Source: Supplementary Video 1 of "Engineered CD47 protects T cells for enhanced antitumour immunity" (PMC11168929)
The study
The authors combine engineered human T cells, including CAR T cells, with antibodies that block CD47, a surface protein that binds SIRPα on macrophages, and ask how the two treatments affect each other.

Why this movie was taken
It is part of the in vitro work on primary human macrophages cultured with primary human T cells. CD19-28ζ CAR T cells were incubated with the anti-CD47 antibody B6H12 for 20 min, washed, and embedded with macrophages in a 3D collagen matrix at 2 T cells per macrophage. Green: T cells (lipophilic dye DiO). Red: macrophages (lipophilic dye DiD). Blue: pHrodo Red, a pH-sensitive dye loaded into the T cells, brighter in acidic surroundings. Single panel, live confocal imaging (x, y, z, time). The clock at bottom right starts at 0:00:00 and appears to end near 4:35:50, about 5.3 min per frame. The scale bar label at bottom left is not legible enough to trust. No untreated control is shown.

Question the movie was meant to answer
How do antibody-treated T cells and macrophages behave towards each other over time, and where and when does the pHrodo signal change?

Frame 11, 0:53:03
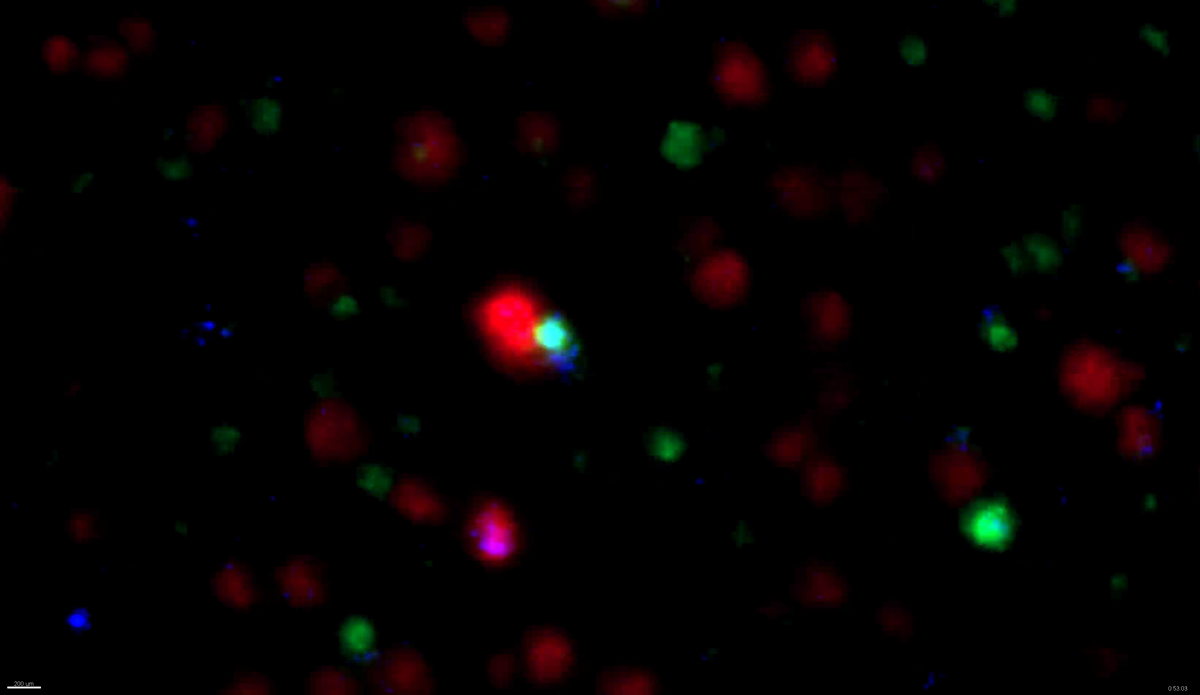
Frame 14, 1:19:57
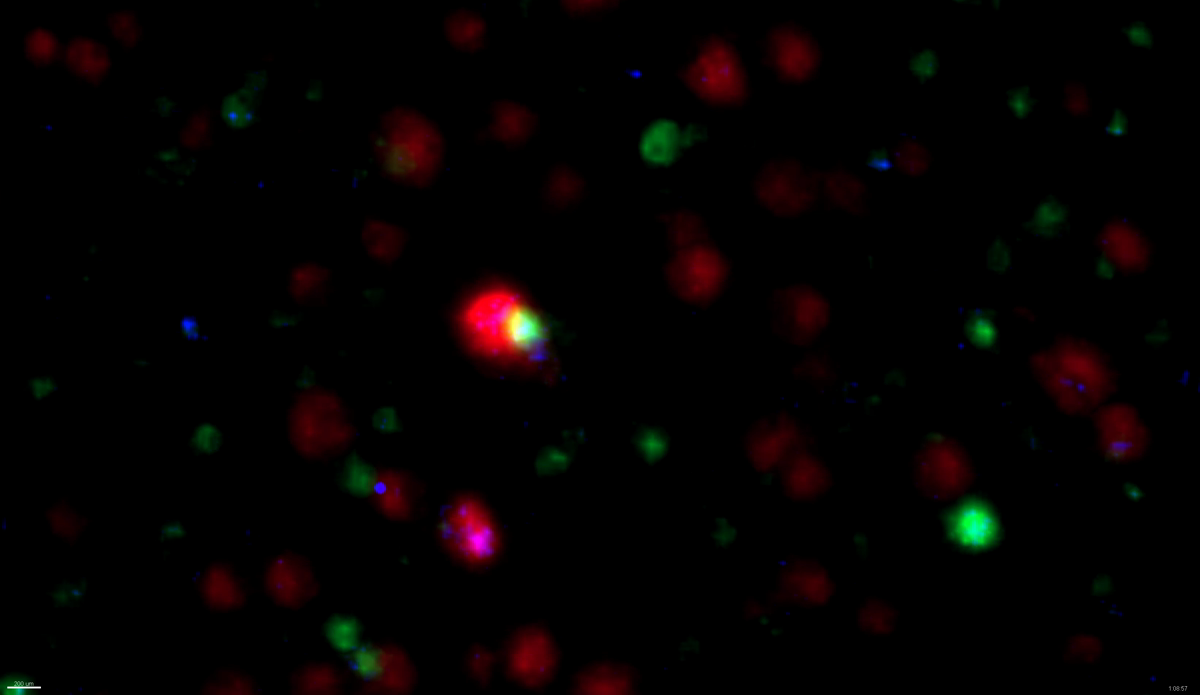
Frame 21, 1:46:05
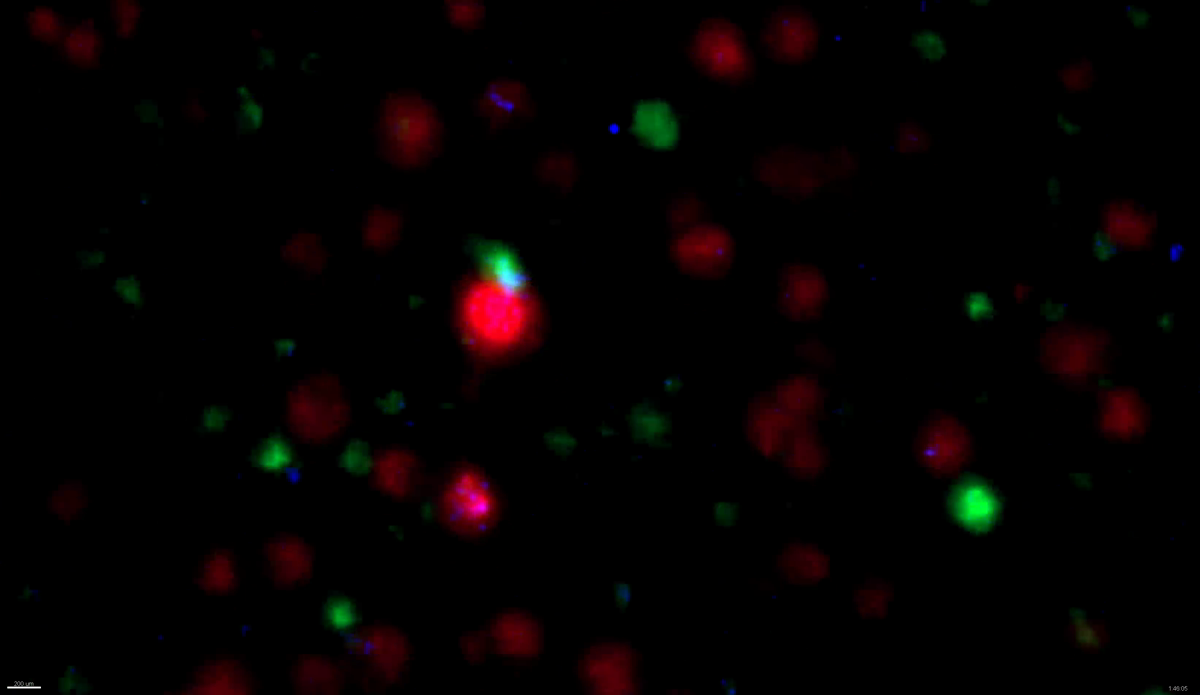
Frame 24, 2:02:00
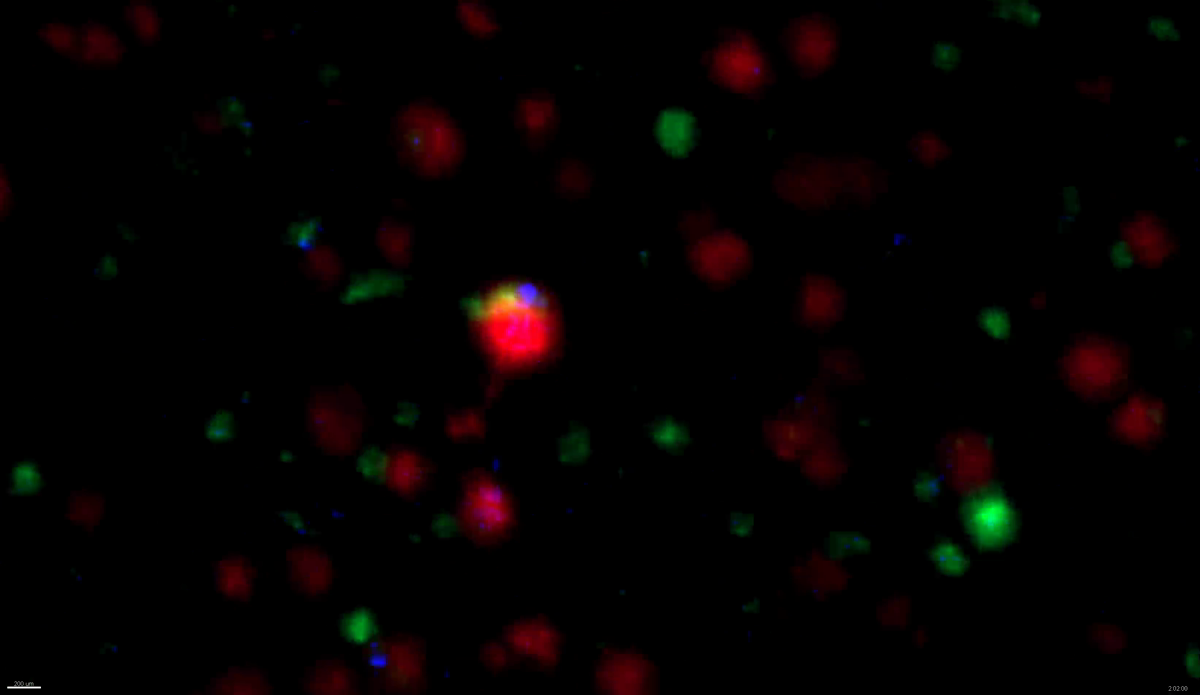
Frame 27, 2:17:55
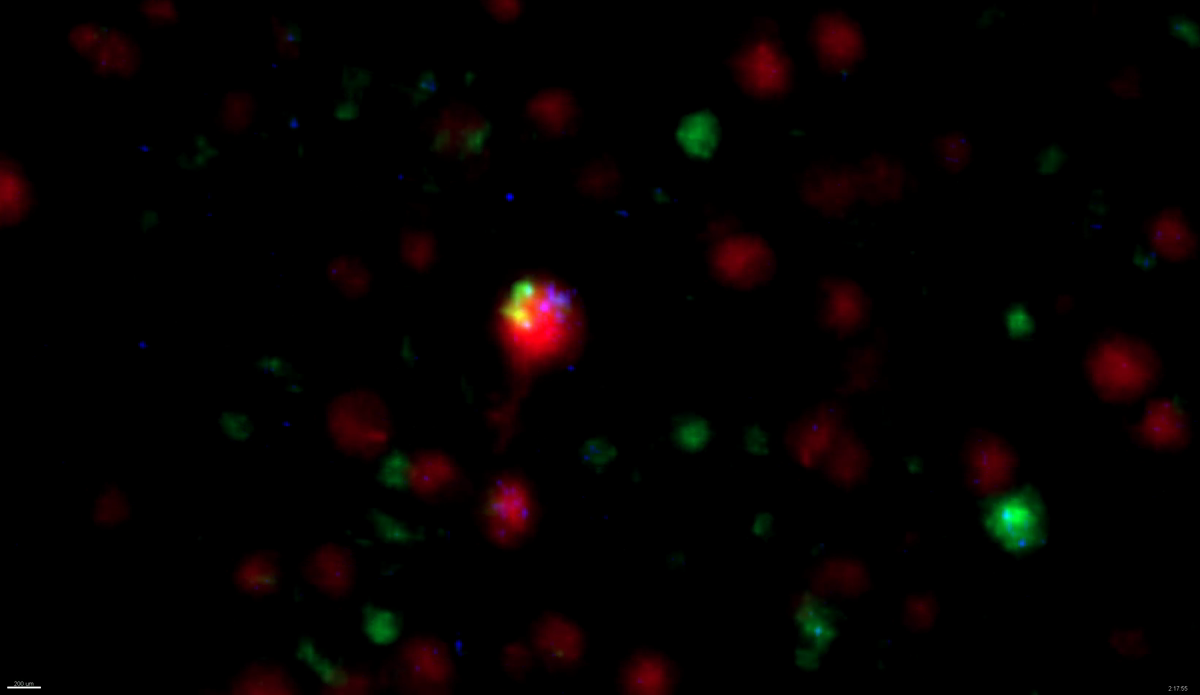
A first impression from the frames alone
A T cell apparently enclosed for tens of minutes comes back out elongated, then is recaptured and fragmented. Seen: from about frame 14 to 18, T cell DiO lies largely over macrophage DiD. By frame 20 the T cell protrudes from another side, elongated, with a faint DiO-positive point beyond its free end. By frames 23-26 it is back in the rim and breaking up. Known: cups can stall and release soft targets. Inference: the elongated shape could mean a living T cell crawling out, not just a passive target being dropped. If so, the outcome with CD47 blocked would be a contest between T cell motility and macrophage pulling, with escape followed by a second, destructive attempt. A T cell lying above or below the macrophage and sliding round it remains a serious alternative.

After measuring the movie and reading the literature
T cell slips outward before macrophage eats it
In one cell pair, an antibody-coated T cell overlaps a macrophage's edge for about half an hour, slides round and sticks out for two frames, then is drawn back, broken up and swallowed; the movie cannot show whether it was ever enclosed before it stuck out.

Macrophages that meet an antibody-coated cell can swallow it, nibble it or let it go. The first reader saw a T cell apparently enclosed, then emerging elongated, then destroyed, and suggested a contest between T cell crawling and macrophage pulling. This is one pair in one movie. The tests that would decide the matter, a z-section, a viability label and a control movie, cannot be run.

The movement is real. From 1:08:57 to 1:30:10 (frames 14-18) about 70% of the T cell overlaps the macrophage outline; at 1:40:47 and 1:46:05 about 20% does; at frames 23-24, 75-81%. Between frames 19 and 20 the T cell moves 27 pixels, roughly 8 µm by the paper's scale, while the macrophage moves 6. Its dye content is continuous, so it is very probably one cell. A second piece appears at frame 22, and the dye is almost gone by frame 41.

Enclosure is not established. Macrophage dye reaches -9 to +9 pixels past the T cell's outer edge at frames 14-18, depending on threshold, against +7 to +21 at frames 33-34, when the cell has clearly gone in. This fits an open cup or a T cell lying over the edge. But frames 23-30, the supposed recapture, give much the same values as frames 14-18, the late pieces are smaller, and at a low threshold all or nearly all of the T cell lies over red. The projection cannot settle depth.

The elongated shape is not special. The T cell was about as elongated at frames 6-9, made an equal 27-pixel move at frame 8, and overlapped and withdrew once at frames 9-11. Its position shifts round the macrophage from -11 to 119 degrees over frames 14-24, with two small reversals, which fits sliding or carriage. The faint point at frame 20 may be one of many passing dim objects. This T cell was already pHrodo-bright at frame 1, so its health is uncertain.

The paper's Extended Data Fig. 4b shows frame 18 as a phagocytic event and next shows 2:28:31, so the outward slip is skipped. The 1:30:10 panel should therefore not be read as committed uptake.

In print, live lymphoblasts engulfed under anti-CD47 sometimes re-emerge (PMC5617392), soft coated particles are released from cups, and coated T cells are nibbled. What remains is one CAR T cell that withdrew while attached and was then eaten: a modest new case of a known kind, cause untested. Re-slicing the z-stack at frames 14-24 would settle enclosure.

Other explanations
1. Nearly closed cup that mechanically released a soft target and then recaptured it (about 18%). For: about 8 µm move in one 5.3 min interval; low-threshold overlap complete; popping is documented. Against: final-state margin not reached at frames 14-18; an equal move occurred at frame 7 to 8 without strong overlap before it.
2. Living T cell crawling out of an enclosing cup, the reader's contest (about 10%). For: elongated, with an extension at the free end; live lymphoblasts engulfed under anti-CD47 can exit. Against: enclosure not shown; same elongation before the overlap; strong pHrodo in this T cell at frame 1 (blue/green 0.65, free median 0.20), so its health is doubtful, though some free cells are also bright in some frames (to 199) and saturation or bleed-through may affect the ratio.
3. Live crawling without enclosure, or passive carriage by a turning macrophage: both lie within the best explanation. The macrophage's DiD tail also changes side at frames 16-20.
4. Cell swap, drift or splice (about 4%). Against: continuous DiO, no duplicate frames, small macrophage motion. Frame 55 is a jump to 15:54:47 and is outside the event.

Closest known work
NEAREST: PMC5617392 (opened): time-lapse with anti-CD47; almost all lymphoblasts are engulfed alive and die, but "a small but significant proportion re-emerged from the phagocytes alive". Same: antibody-coated live lymphoid targets, exit after apparent engulfment. Differs: leukaemia cells, U937 macrophages; no recapture and break-up in the parts read. What is left as new: one CAR T cell in collagen that withdraws while attached and is then eaten; exit itself is not new.
PMC8585483 (opened): soft antibody-coated particles are released by popping (about 24%) or partly eaten (about 14%). Differs: inert particles.
PMC12716991 (opened): anti-CD47-coated Jurkat T cells are nibbled or engulfed depending on target tension. Differs: no withdrawal and retry in the passages read.
PMC10582093 (not opened, abstract only): incomplete digestion of entrapped cancer cells.
PMC11168929 (source, opened).

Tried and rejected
Drift, splice, duplicate frames, cell swap. Overlap fraction as proof of enclosure: threshold-dependent. Single-line edge profile: on its own it suggested no enclosure, but the nine-threshold version shows it cannot separate frames 14-18 from 23-30, so I weakened that claim. Separate outer red peak: not validated by late frames, dropped. Faint point as a tail or tether: not separable from passing objects. Elongation as evidence of escape: already there at frames 6-9. Second pair: none lasting.

